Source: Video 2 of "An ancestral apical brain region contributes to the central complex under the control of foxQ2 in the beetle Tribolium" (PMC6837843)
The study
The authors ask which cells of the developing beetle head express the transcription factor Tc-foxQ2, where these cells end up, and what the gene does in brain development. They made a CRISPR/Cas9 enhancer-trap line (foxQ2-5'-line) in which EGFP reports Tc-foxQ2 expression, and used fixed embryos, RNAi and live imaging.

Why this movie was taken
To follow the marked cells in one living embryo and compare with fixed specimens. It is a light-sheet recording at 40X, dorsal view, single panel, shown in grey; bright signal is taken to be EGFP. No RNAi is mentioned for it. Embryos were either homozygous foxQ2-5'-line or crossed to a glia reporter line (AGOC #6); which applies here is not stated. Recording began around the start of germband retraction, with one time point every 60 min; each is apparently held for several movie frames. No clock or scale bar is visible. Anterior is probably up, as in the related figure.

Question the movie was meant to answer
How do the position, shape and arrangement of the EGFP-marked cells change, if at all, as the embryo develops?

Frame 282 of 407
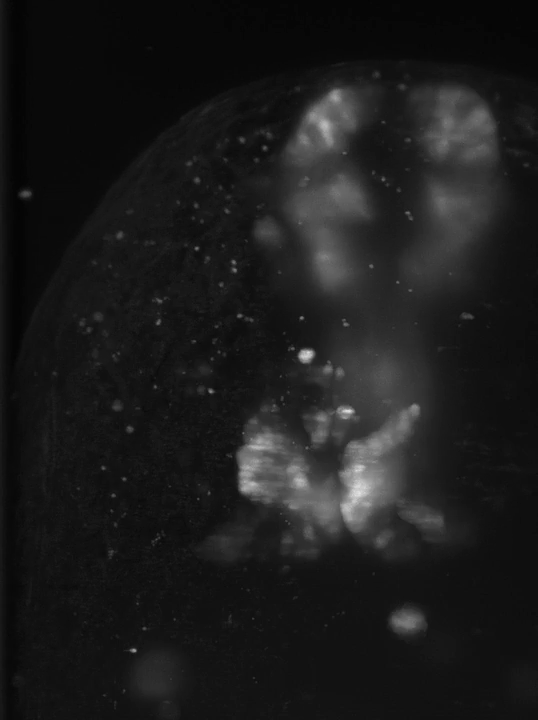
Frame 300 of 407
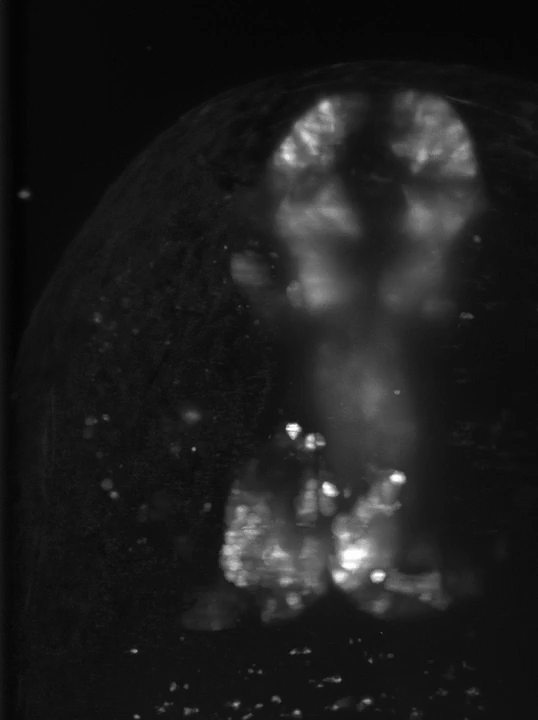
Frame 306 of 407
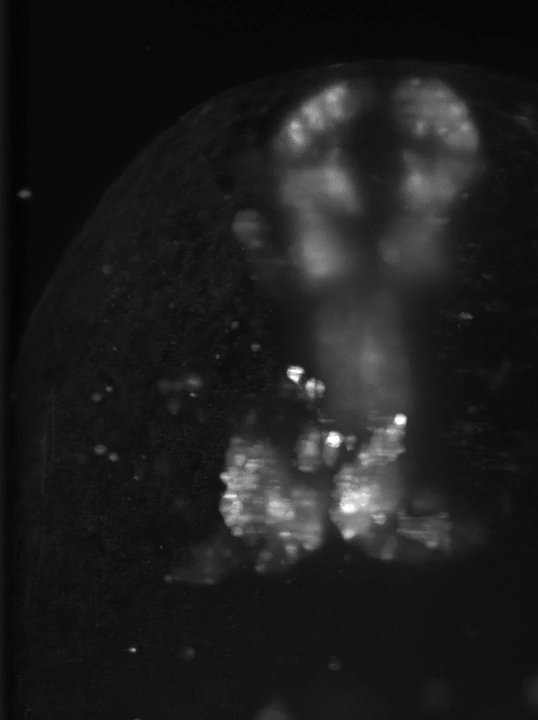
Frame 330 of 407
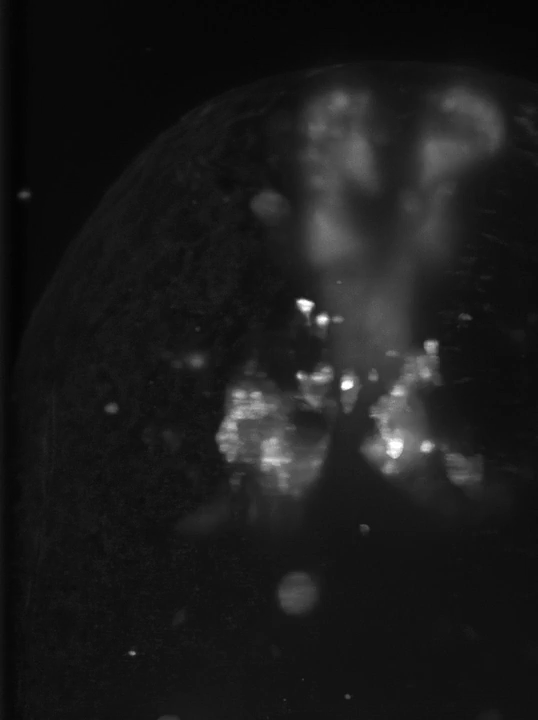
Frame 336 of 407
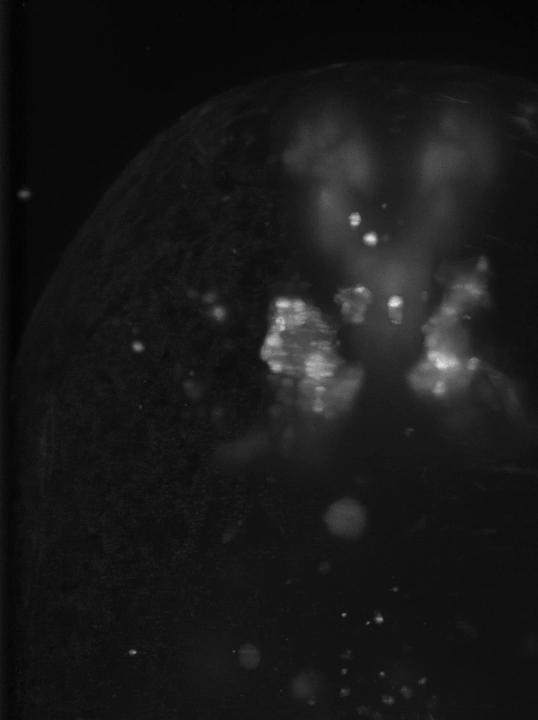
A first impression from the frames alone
Brain lurches backward for one time point and recoils almost completely. Seen: clusters, midline groups and lateral patches jump back together, then return close to their earlier position one time point later, while the domes do not share the backward jump. A step that reverses within about an hour looks like elastic loading and release rather than growth. Established elsewhere: the contracting serosa pulls the membranes back in Tribolium. Inference: the brain is mechanically coupled to a membrane or to yolk that is pulled and then tears free, while the labrum is much less coupled. Early muscle twitching is an alternative, and at hourly sampling the single displaced frame could be one instant of repeated movements.

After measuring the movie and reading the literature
Beetle head jerks backward as its membranes withdraw
In two of two filmed beetle embryos the head is pulled back by roughly 7 to 17 micrometres at one hourly time point and has sprung forward by the next, around the time the surrounding membranes appear to withdraw, and in the one embryo filmed whole the tail moves the opposite way.

Late in development the beetle embryo sheds two membranes, the amnion and serosa. They rupture under the head and are pulled to the back by serosal contraction, fast enough to squeeze the abdomen (PMC4786423). Is the one-hour backward jump of the brain in Video 2 real, and is it this event? The second half cannot be settled here: neither movie has a membrane reporter, sampling is hourly, and no perturbation exists.

The jump is real. At frame 300 all brain groups move back 59-63 px, and at frame 306 they return 56 px, about 17 um by the Fig 6 bar. The 31 preceding hourly steps never exceed 14 px, although early in the movie forward steps reach 25 px. A bead outside the embryo and the shell stay still, so the stage did not move.

The reference was less steady than stated. The labral domes lack the backward step at frame 300 but swing about 40 px sideways then, after 12-13 px back and about 20 px the other way an hour before, and move 22-27 px forward afterwards. They are not weakly affected, and some roll of the head is likely.

The event repeats in the one other movie, so in 2 of 2 embryos. At 61 h in Video 1 the brain moves posteriorly and dorsally by about 7 px, then forward 14 px; other steps there are at most 3 px. The abdomen, visible in this embryo only, does the reverse: forward 3-6 px, then back 8-9 px. The embryo is shortened from both ends and released, which no sample translation can do.

Surface puncta fall at the same step in both (83 to 37; red dorsal 47 to 24), and in Video 2 a band of puncta appears behind the brain for that time point only. Against this, puncta decline gradually anyway, and in the lateral view of Video 1 the drop comes one hour later. That puncta mark membranes is inference.

Twitching is the main rival. It normally starts over seven hours after rupture at 30C, and Video 1 shows no similar jump before or after, though hourly stacks could miss twitches.

So a membrane squeeze is the best explanation, about 75%. A brain-specific tether, yolk coupling and true elastic recoil are untested, and weak labral coupling is not supported. The source paper does not mention the event. Abdominal squeezing and head displacement under blocked rupture are known; the wild-type head lurch was not found in the passages read. It is a modest new case of a known process.

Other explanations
1. Stage, sample or registration jump, about 1%. Against: bead and shell still, opposite motion of head and tail. 
2. Muscle twitch caught in one stack, about 10%. For: a single displaced time point in each of 2 embryos, hourly sampling. Against: no comparable reversing step in Video 1 before (T25-T60) or after (T70-T88, at most 3 px); puncta drop at the same step in both; first twitches at 59.7 h versus serosal rupture at 52.1 h at 30C. The late quiet also means this test had no twitch it could be seen to detect, so it is weak. 
3. Roll or pitch in the projection as the sole cause, about 9%. For: in Video 2 the domes swing 40 px sideways after 20 px the other way, so some roll or oblique view is likely there. Against: the Video 1 lateral view shows posterior and dorsal displacement. 
4. Start of the ventral bending reported by the paper, about 5%. Against: that movement is forward and follows (-29, -38, -86 px).

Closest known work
Nearest, opened: PMC4786423 (Hilbrant 2016). Same: rupture and everting withdrawal of amnion and serosa, serosal squeezing of the wild-type abdomen within minutes, relaxation after snapping, and head displacement in Tc-zen2 RNAi. Left as new: a backward lurch and return of the wild-type head with simultaneous forward motion of the abdomen; not in the passages read, and its videos were not viewed and may show it. 
PMC3828757 (passages): rupture under the head, contraction to the back; no head recoil in passages read. 
PMC4117572 (passages): rupture and twitch times. 
PMC12705995 (passages): datasets that could test it. 
PMC7536231 (passages): Tc-zen2 in withdrawal. 
PMC11274815 (opened; keyword search found nothing). 
Strobl and Stelzer 2014 was not found or opened.

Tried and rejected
Stage shift or splice. A chained bead track failed by box drift and was replaced by unchained steps, at most 1 px from T2 on. Green-cluster tracking in Video 1 jumped to yolk globules. Yolk front and yolk tracking were unclear. Matching single puncta failed even at quiet steps (at most 19% matched), so it is uninformative. 'Labrum pulled an hour earlier' was rejected.

